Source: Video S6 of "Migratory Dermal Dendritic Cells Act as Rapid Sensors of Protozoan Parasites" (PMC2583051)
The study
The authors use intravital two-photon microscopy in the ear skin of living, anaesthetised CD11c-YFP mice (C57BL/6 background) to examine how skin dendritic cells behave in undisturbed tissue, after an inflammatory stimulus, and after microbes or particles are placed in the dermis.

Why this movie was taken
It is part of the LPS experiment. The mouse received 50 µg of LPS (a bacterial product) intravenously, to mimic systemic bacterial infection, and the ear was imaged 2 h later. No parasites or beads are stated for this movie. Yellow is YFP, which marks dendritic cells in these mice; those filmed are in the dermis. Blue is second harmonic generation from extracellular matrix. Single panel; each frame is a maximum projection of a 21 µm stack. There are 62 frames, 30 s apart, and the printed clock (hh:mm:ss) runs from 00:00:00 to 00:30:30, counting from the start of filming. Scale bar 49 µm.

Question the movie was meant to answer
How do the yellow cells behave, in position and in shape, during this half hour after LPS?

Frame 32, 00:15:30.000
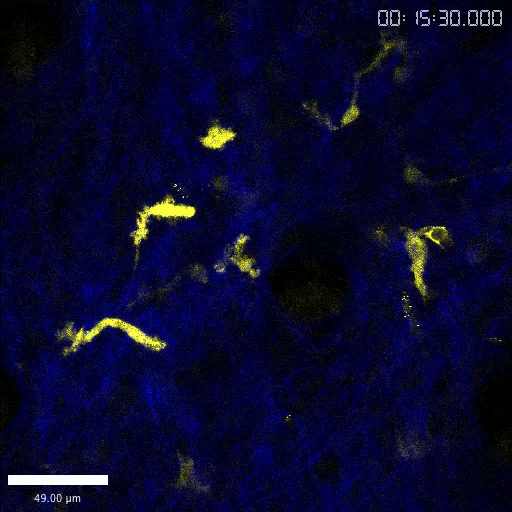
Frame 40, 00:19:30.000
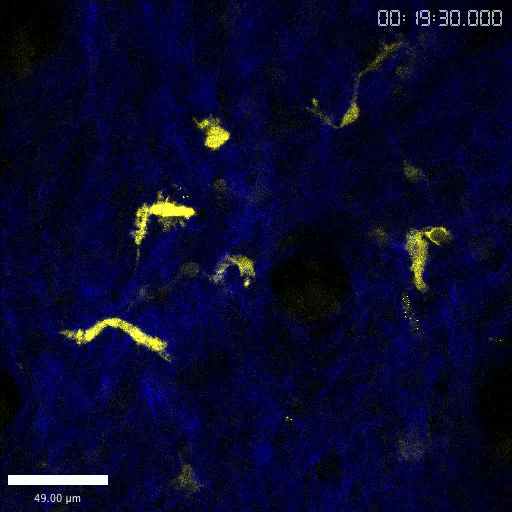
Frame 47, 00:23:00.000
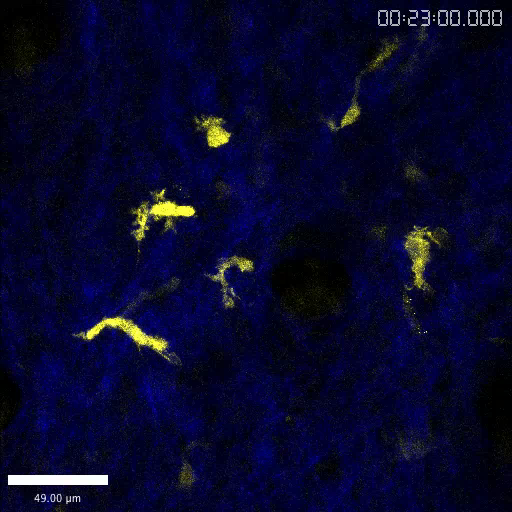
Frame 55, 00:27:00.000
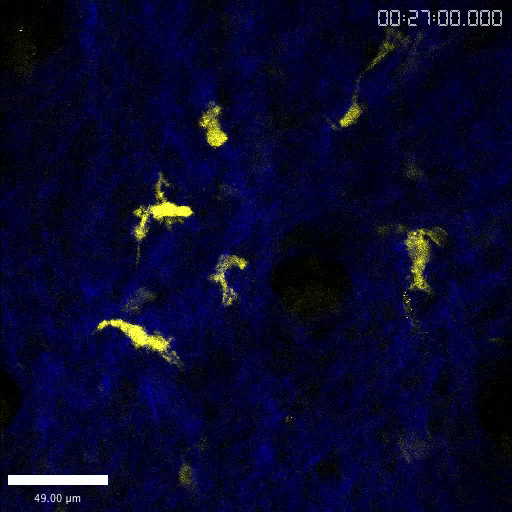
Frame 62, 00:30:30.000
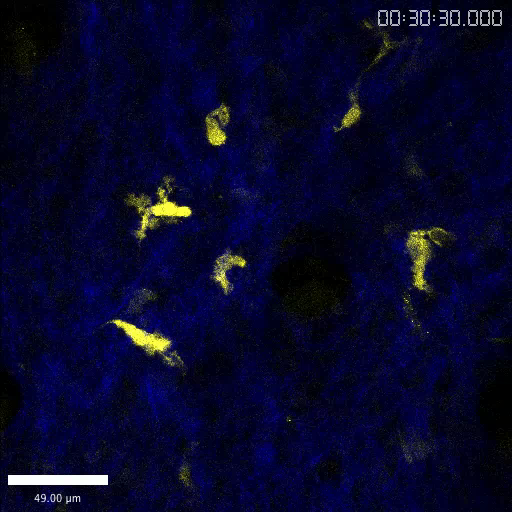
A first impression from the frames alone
The bowed cell reverses direction after the hooked cell's arm arrives, and both bodies start moving at about 20 min. Frames: the bowed cell shifts slightly toward its splayed end until about 15 min. The hooked cell's arm reaches the region above its bend by about 15.5 min. The splayed end then tapers at 18-19 min and withdraws steadily from about 20-20.5 min to the end. The hooked cell's rounded rear starts its run within about a minute of that withdrawal and stops beside the bowed cell. Inference: contact or a short-range signal could have repolarised the bowed cell, like contact-triggered reversal in other motile cells, or a shared local cue could act on both. The notes treat the two movements separately. This is one pair, so coincidence is possible.

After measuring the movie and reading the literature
Skin cell turned before its neighbour reached it
After a bacterial stimulus, one stretched immune cell in mouse skin did reverse direction, but one of its ends had already turned at about 9-10 minutes, some 6 minutes before a neighbouring cell's arm came near, so that arm's arrival is unlikely to have started the reversal.

Two tests the idea needs cannot be run: whether the cells touch in depth, and whether contacted cells reverse more often than uncontacted ones. This is one pair.

The reader noticed a real event. A long bowed dendritic cell creeps toward its splayed left end, then gives that end up and gathers at the right. The left end turns at 17.75-18.25 min and withdraws at about 2 um/min, against tissue drift of about 1 um. A dim hooked cell reaches toward the bend; its rounded rear runs in from 20.25 min and stops beside the bowed cell.

The proposed order fails in this pair. The right end turned first, from retracting to advancing at 9.0-10.25 min, and the centroid by 11.5-14 min. The hooked cell was then 13-16 um away. Its arm came to about 4-5 um only at 15.5-16 min and reached the measurement floor at about 20 min. The shared 20 min start fails too: withdrawal began 2 min earlier, and the hooked rear had been moving since 9.25-9.5 min, with a pause.

Three measurements count against my simpler reading. A different dim patch lay against the bend until about 9 min, overlapping the right-end turn, so that turn was not clearly contact-free. The left end's final collapse does follow the arm's near approach by about 2 min. And 4 of 7 end turns, from 3 of 5 cells, bunch at 9-11.5 min, so a shared change is possible, although that window was noticed afterwards and shape-change curves show no common step.

I still favour ordinary wavering of an LPS-slowed cell. Its left end had already advanced and retreated once. A branched cell withdrew an arm of about 25 um with its tip 23-28 um from any other visible object. By a count that misses merged neighbours, 6 of 7 turns lay more than 5 um from one. In S7's one comparable pair, judged by eye, the new protrusion precedes clear joining and the cells stay together. Spontaneity is inferred; unlabelled cells are invisible.

The paper reports LPS slowing and does not analyse pairs in the passages read. Figure S2 shows this field, but its 30 min panel carries the starting shapes. Contact repulsion is well described in fly blood cells, where it follows lamella overlap and is absent after contact with a cell's rear; the approach here is to a mid-body bend. What remains open is whether the arm's near approach helped tip an already turning cell.

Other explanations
1) The arm's approach tips an already turning cell (about 10%). For: left-end turn 17.0-18.25 min after the near approach at 15.5-16 min. Against: the approach is to the bend, not an active end; the stricter gap had reopened to about 8 um; 1 pair; no depth.
2) A shared local or field-wide change at 9-11.5 min (about 10%, raised after). For: 4 of 7 end turns (bowed right end 10.0; right-hand cell 11.0; middle cell 9.0 and 11.5), plus the hooked rear's start at 9.25-9.5. Against: the window was chosen after looking, two turns are from one cell, 2 of 5 cells have no turn there, the shape-change curves show no common step, and no end turn falls at 18-25 min, so it does not explain a 20 min start.
3) Loss of the earlier dim patch releases the bowed cell (about 4%). For: the patch leaves at 9-10 min, close to the right-end turn. Against: order unresolved, depth unknown.
4) Drift, focus or brightness artefact (about 1%): drift about 1 um against 27 um; timing holds across four outlines and a second method, although slow dimming occurs.

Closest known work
Nearest: PMC2583051 (source, opened): same movie, LPS slowing with short displacement. New here is only the end-by-end timing of 1 cell and its neighbour.
PMC4398973 (opened by passages): fly blood cells repel after lamella overlap, within about 2-5 min; no repulsion when a cell contacted another's rear or a static cell's lamella. Same: contact and reversal on a minutes scale. Different: here the approach is to the mid-body bend, turning starts first, and the partner stays.
PMC4761371 (opened by passages): review of contact inhibition of locomotion; haemocytes, fibroblasts, neural crest; no dermal dendritic cell example in the passages returned.
PMC3773336 and PMC5161303 (abstracts only, not opened): cell collisions on micropatterned lines; the second lists reversing, sticking and walking past as outcomes.
Searches 25-27, 29-32 and 35 returned no report of contact-triggered reversal between dermal dendritic cells; these are limited title-and-abstract searches.

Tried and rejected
Automatic census of end reversals (4 turns in S6, 10 in S7, 6 in S3), dropped as a rate test: many gaps sit at the floor (a cell's own dim edges) and touching cells merge. Of its 20 turns, 16 have a body gap of 5 um or less, which on its face goes against my reading but is inflated by that fault. A second count with own edges excluded (S6 only, 2 um turns) gives 1 of 7 within 5 um, but misses merged neighbours, so it errs the other way. The automatic hooked-tip trace jumps between pieces and was not used. A field-wide burst was looked for: none in shape-change curves, but end turns bunch at 9-11.5 min (4 of 7); not tested against chance. White versus yellow hue was not used for depth.

